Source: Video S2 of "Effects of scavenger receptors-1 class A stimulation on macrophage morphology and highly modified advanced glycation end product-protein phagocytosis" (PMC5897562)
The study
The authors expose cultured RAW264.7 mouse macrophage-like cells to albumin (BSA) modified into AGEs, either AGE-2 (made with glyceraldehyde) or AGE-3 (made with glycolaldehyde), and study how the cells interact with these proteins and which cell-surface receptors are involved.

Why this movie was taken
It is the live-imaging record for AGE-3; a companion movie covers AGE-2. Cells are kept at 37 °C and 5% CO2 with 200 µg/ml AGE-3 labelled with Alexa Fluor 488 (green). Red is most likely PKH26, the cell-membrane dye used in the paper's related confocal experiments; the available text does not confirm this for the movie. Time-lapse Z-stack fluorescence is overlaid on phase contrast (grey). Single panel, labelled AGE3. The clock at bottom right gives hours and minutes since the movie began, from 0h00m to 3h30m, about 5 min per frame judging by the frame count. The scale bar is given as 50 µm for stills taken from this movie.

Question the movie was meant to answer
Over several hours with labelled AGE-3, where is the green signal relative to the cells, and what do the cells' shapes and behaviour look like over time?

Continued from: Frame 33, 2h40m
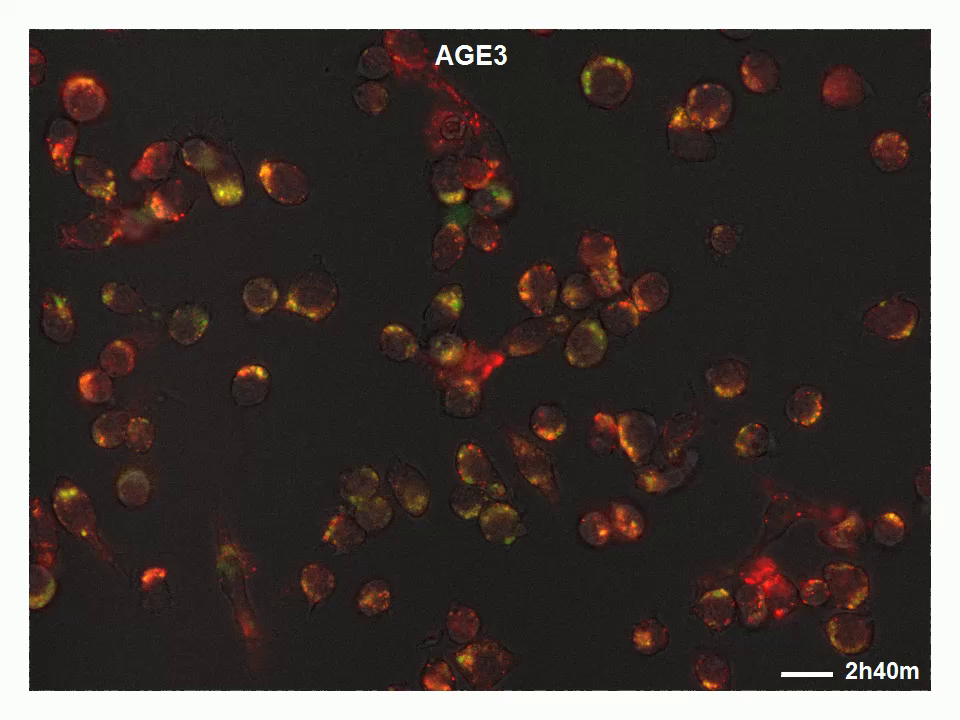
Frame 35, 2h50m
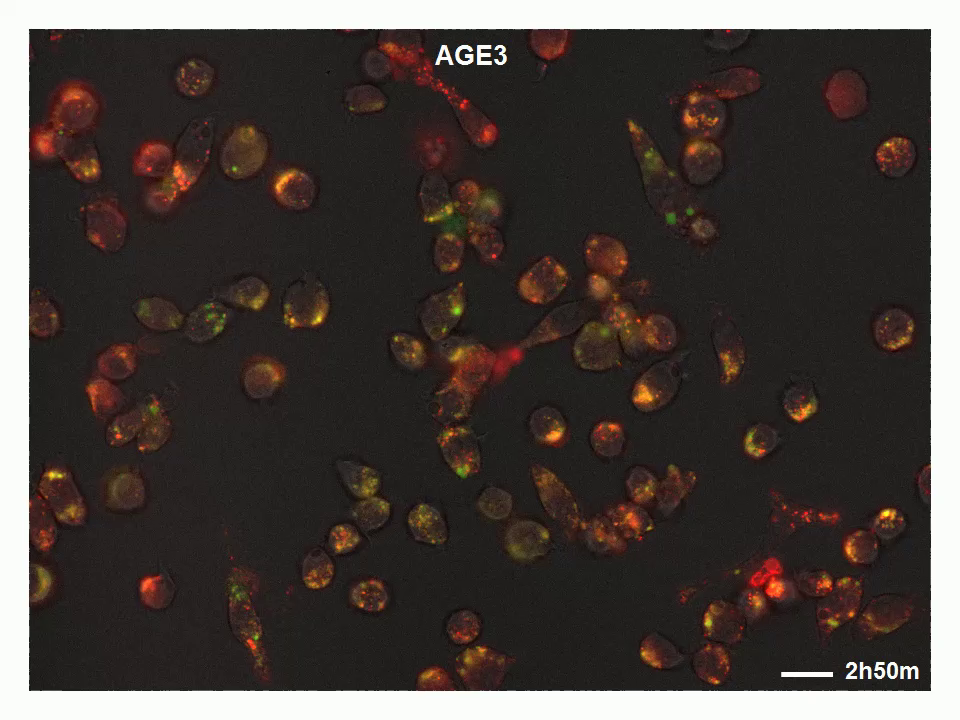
The macrophages can spread and contract without losing their AGE-3. The upper-right cell that had rounded with a crescent flattens again by 2h45 and is a long, tapered cell by 2h50, with dye-poor AGE-3 spots along its body and two bright ones at its broad end. The spots of the crescent spread out as the cell lengthens, so rounding had probably only gathered the same cargo. Dye-poor endosomes or lysosomes would explain them, though the end spots could still be surface aggregates. Dye-poor spots also stand out in two cells near the centre.

A round cell right of centre elongates over both steps, its granules clustered at one end. Where the lower-right cell divided, the pair becomes irregular but is still touching at 2h50, consistent with daughters respreading before they part, both still carrying label.

The upper-central AGE-3 patch persists; a neighbour's granules line the edge facing it, which suggests local capture but does not show it.

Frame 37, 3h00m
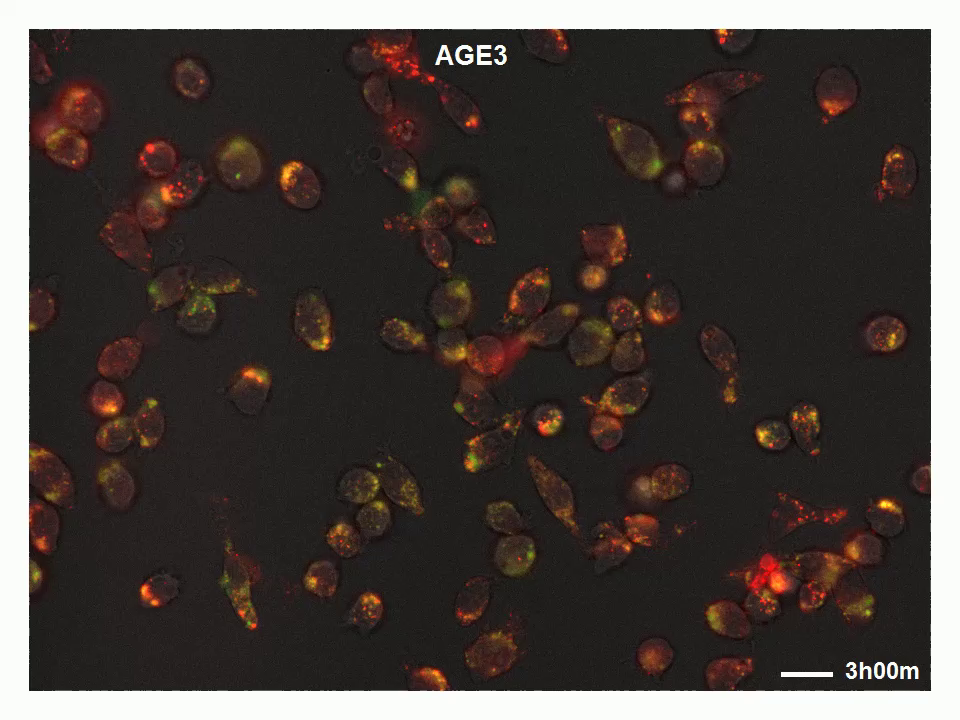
The macrophages keep crawling and reshaping with AGE-3 attached or inside, and their label is regrouped rather than shed. The long upper-right cell shortens and plumps by 2h55, then becomes a teardrop; its two bright end spots give way to a single edge patch that stays with it, which strengthens firm binding or uptake, though it could still be a surface aggregate.

A spindle on the right flattens to a streak of granules at 2h55, then re-forms with granules packed into its tail, so vesicles probably stay along its long axis. Its loaded neighbour rounds, with granules in a crescent, and by 3h00 pushes out a granule-bearing process. Two round cells, one near the centre and one lower down, elongate and move towards clusters.

The upper-central AGE-3 patch and the ring of cells around it move together, carrying the patch about one cell diameter in these ten minutes. A bordering cell stretches away ahead of it with AGE-3 and dye concentrated at the contact end. The patch is therefore probably attached to cells, which may be pulling it; the concentrated label fits local capture or vesicles gathered there by cell polarity.

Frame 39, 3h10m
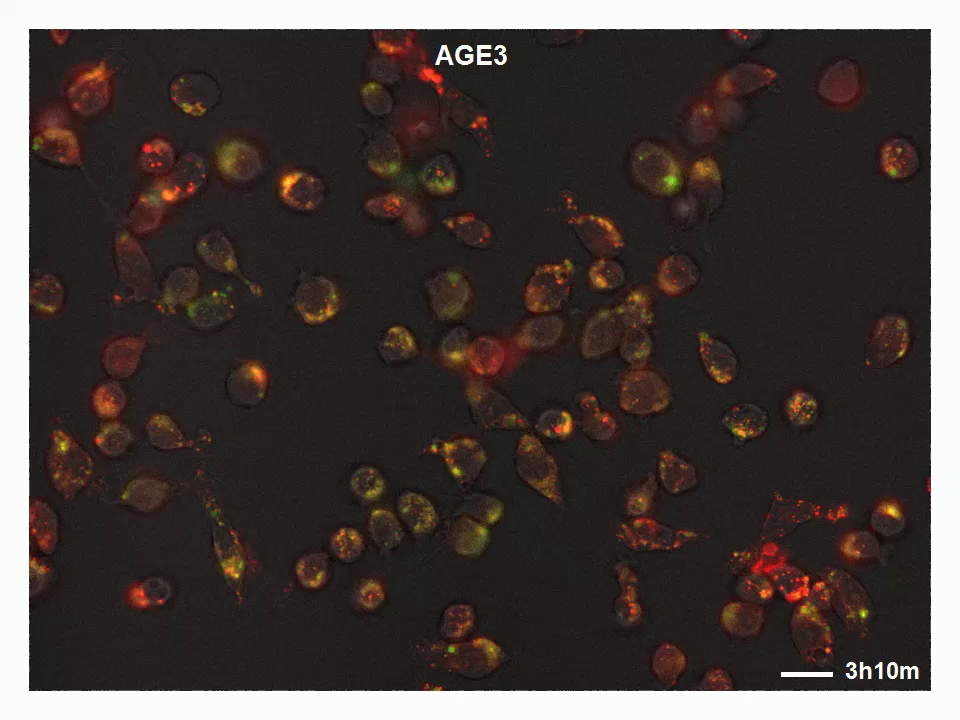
The macrophages keep hold of their AGE-3 while switching the direction in which they extend. The right-hand spindle pulls in its granule-packed tail by 3h05, leaving a crescent at that end, then pushes a process from the opposite end by 3h10, with label at both ends. Contraction of the old rear and new actin protrusion would explain this, with some vesicles probably carried forward. The upper-right teardrop cell rounds by 3h05 but keeps one bright, dye-poor AGE-3 spot at its edge, again favouring firm binding or uptake.

Contacts loosen too: the two daughters of the lower-right division part by 3h05, about 25 minutes after they appeared. One spreads with scattered granules and the other extends a process, so both crawl with inherited label. An upper-left round cell flattens, then rounds within 5 minutes, its granules regrouped in a crescent.

The upper-central AGE-3 patch keeps moving with its cells and looks weaker, while an adjoining cell shows distinct, dye-poor AGE-3 granules. Capture is possible, but that cell was blurred at 3h00, so a change of focus could dim the patch and reveal existing cargo.

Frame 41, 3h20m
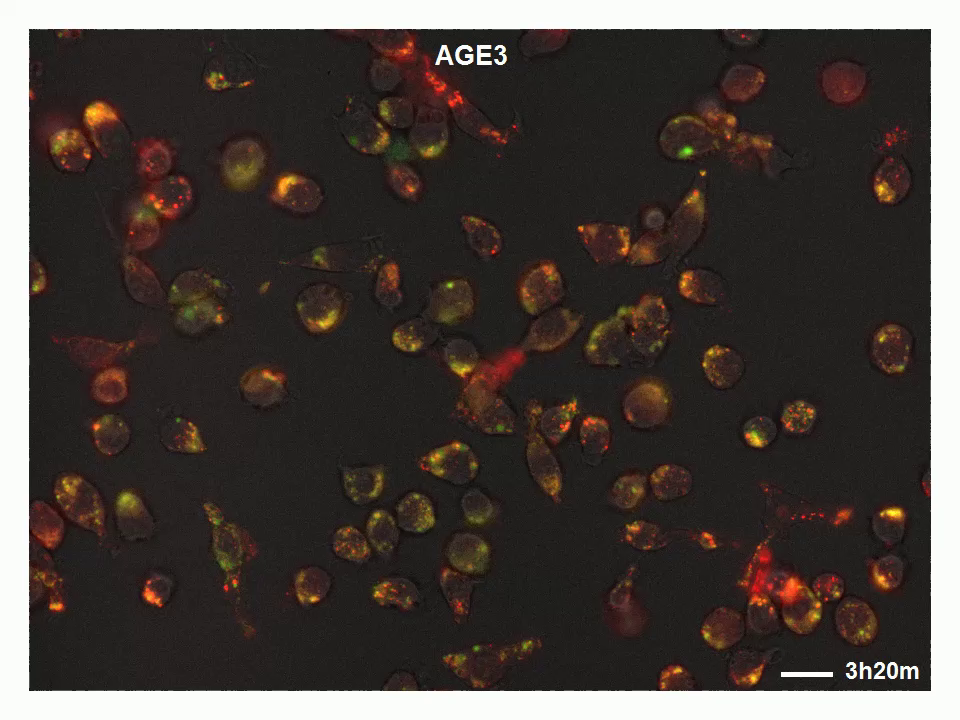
The macrophages keep remodelling around retained AGE-3. The upper-right cell flattens by 3h15 and elongates by 3h20, yet its bright, dye-poor AGE-3 spot travels with it and now lies just inside its lower outline. That fits uptake into an endosome or lysosome, though a patch on its upper or lower surface would look similar. Its neighbour becomes a spindle with AGE-3 and dye at one end and in the tip of a new process, as polarised protrusion with vesicle transport would do.

Retracting ends behave differently. A cell at the right edge tapers at 3h15, then rounds with AGE-3 in its body, while dye-rich, AGE-3-poor granules sit beyond its upper end, probably in a thin tail or left-behind membrane. Left of centre, a spread cell draws into a thin spindle by 3h20, and a small piece carrying both labels stays where its tail had been, so moving cells can leave some AGE-3 behind. The lower-left spindle instead extends a beaded tail carrying both labels.

The upper-central AGE-3 patch is distinct between its cells and is still moving with them.

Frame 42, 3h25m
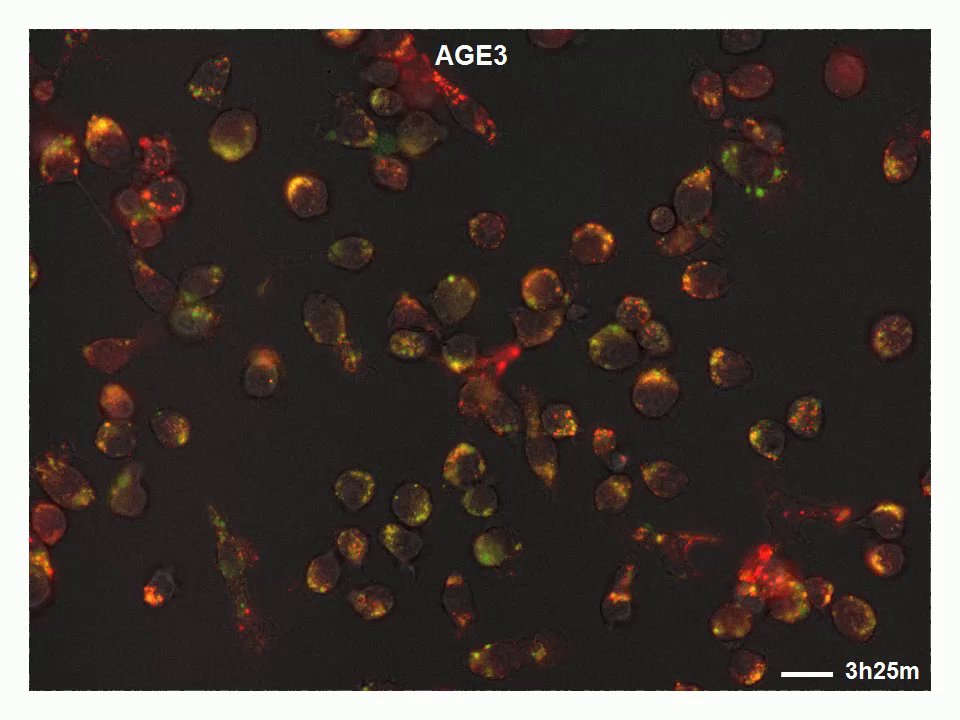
The macrophages re-polarise within five minutes, and AGE-3 follows the new axis. Left of centre, a round cell with a one-sided crescent becomes an oval with a granule-filled process on the side where the crescent lay. Actin protrusion with vesicle transport would explain this, and the crescent was probably many vesicles held together. Above it, a thin spindle contracts to a compact oval, keeping label at both ends; the two-label piece from its old tail remains on the substrate, so not all of its cargo was withdrawn.

At the upper right, the cell with one bright AGE-3 spot is gone from its place, and a flattened cell beside it carries several dye-poor spots along its edges. If this is the same cell, it moved fast and its cargo dispersed, but its identity is uncertain. Right of centre, two granular cells that overlapped at 3h20 lie side by side again, as they did earlier, so they have moved apart rather than divided.

A long, fine process that has joined a loaded left-edge cell to a neighbour since about 3h00 stands out but carries no visible AGE-3. It is more likely a retraction fibre than a transport route. The upper-central AGE-3 patch persists.

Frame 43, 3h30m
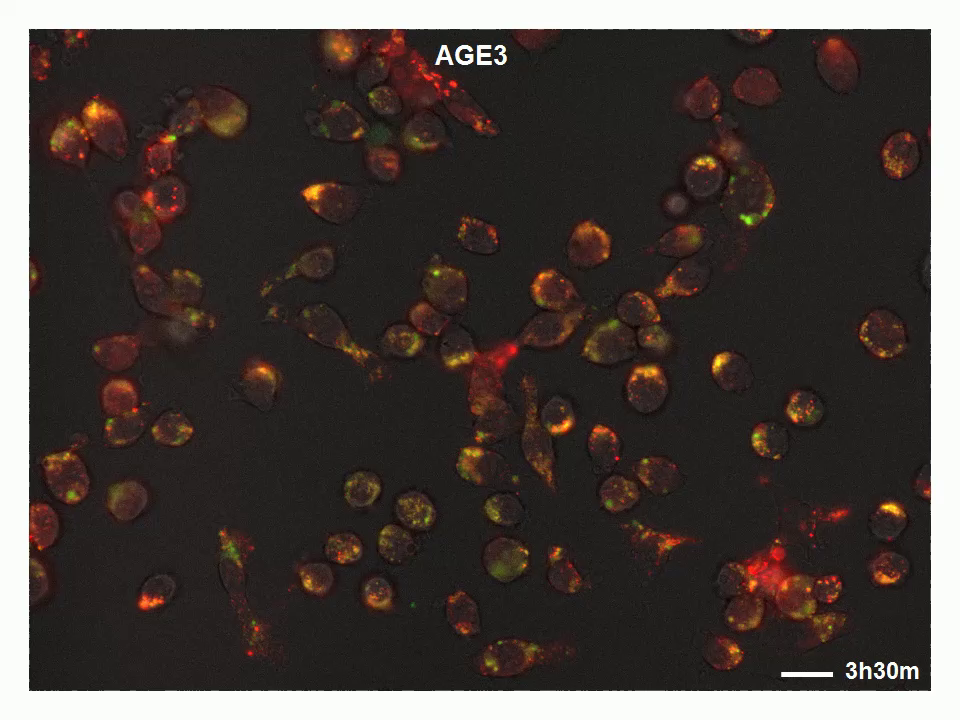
The macrophages end the recording loaded with AGE-3 and still re-polarising. Left of centre, a round cell with a label crescent becomes a teardrop with AGE-3 and dye packed into its pointed end. Below it, the compact oval extends a granule-bearing process back towards its old position, and the tip reaches the spot where the two-label piece had lain. It has probably followed its old adhesion track and regained contact with the piece, though whether it takes it up is not shown. The cell beneath lengthens its granule-filled process, consistent with continued vesicle transport.

The long fibre from the left-edge cell is fainter but still traceable, and still without AGE-3. At the upper right, the flattened cell curves and gathers its dye-poor AGE-3 spots along one edge; they stay with the cell, though surface or internal position remains unresolved.

Over 3.5 hours, AGE-3 became mostly cell-associated and granular, largely overlapping the dye, which fits binding and endocytosis. The upper-central patch still sits between cells after travelling with them, so not all label was captured. Loaded cells divided and moved, but without untreated cells here, their shape changes cannot be attributed to AGE-3.

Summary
RAW264.7 macrophages crawl by cycling between actin-driven protrusion and contraction, and they take in extracellular protein by endocytosis. In this cell line, other work finds that AGE-3 uptake depends on the scavenger receptor SR-A/CD204 (PMC7833212). The cells carried no detectable AGE-3 at 0h00m. Label appeared within about 5 minutes in one spindle cell and between cells in two clusters, and on many cells from about 15 minutes, mostly overlapping the membrane dye (probably PKH26). It kept rising, with focus-related jumps, to a maximum at 3h20m. Dye-poor AGE-3 was present from the start but became more common: its share of labelled area rose from about 1% in the first 45 minutes to about 5% after 2h50m. Receptor binding, endocytosis and sorting would explain this, although the overlay identifies neither receptors nor compartments.

Throughout, cells elongated, flattened and rounded up, often within 5–10 minutes. Granules lined new processes and gathered into crescents when cells rounded, so the cargo probably follows the cytoskeleton. Cells divided at about 20 and 30 minutes, and loaded ones at about 1h45m and 2h40m; the last pair of daughters parted by 3h05m. There was no clear net spreading: roughly a quarter of cells were clearly elongated both at the start and at the end.

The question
The movie answers this partly. It shows that AGE-3 becomes mostly cell-associated: absent at 0h00m, granular in many cells by 1h30m, and widespread at 2h20m, 3h00m and 3h30m. It usually overlaps the dye in crescents, clusters and processes. Spots that travel with reshaping cells (2h40m–3h20m) favour firm binding or uptake, but the Z-stack overlay cannot separate surface from interior.

Shape and behaviour are also clear: mixed round, tapered and spread cells that stay motile, change shape reversibly and can divide. In the companion AGE-2 movie, label becomes visible only after about an hour and the elongated share rises from about one in eight to four in ten, though display settings may differ. Whether AGE-3 causes any of the behaviour is not answered, because no untreated cells are shown. The receptors are not tested here either.

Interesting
1. The AGE-3 patch in the upper-central cluster moves with its cells. It forms within minutes, grows, and stays put until 2h30m. It is then carried nearly two cell diameters by 3h00m and more than three by 3h30m, ringed by cells whose label often faces it. It is probably an aggregate tethered to cell surfaces, not loose protein trapped in place. Fairly sure of the movement, less of its identity. Test with trypan blue quenching and three-dimensional imaging.

2. AGE-3 separates from the dye over time. One compact spot in the lower-left spindle, followed from about 15 minutes, falls from a dye-to-AGE-3 ratio near 0.8 to about 0.4 by 1h30m. Ligand and membrane may be sorted apart, but more ligand joining the spot, aggregates or sequential channel exposures could mimic it. Test with a pulse-chase alongside Rab5, Rab7 and LAMP1 markers.

3. The cell dividing at 2h40m held its clusters around a dim centre until 2h30m, then across its middle, and both daughters carried label. Vesicles may be partitioned at mitosis. Fairly sure for this cell, but not that sharing is equal. Test by counting AGE-3 vesicles per daughter with DNA and tubulin markers.

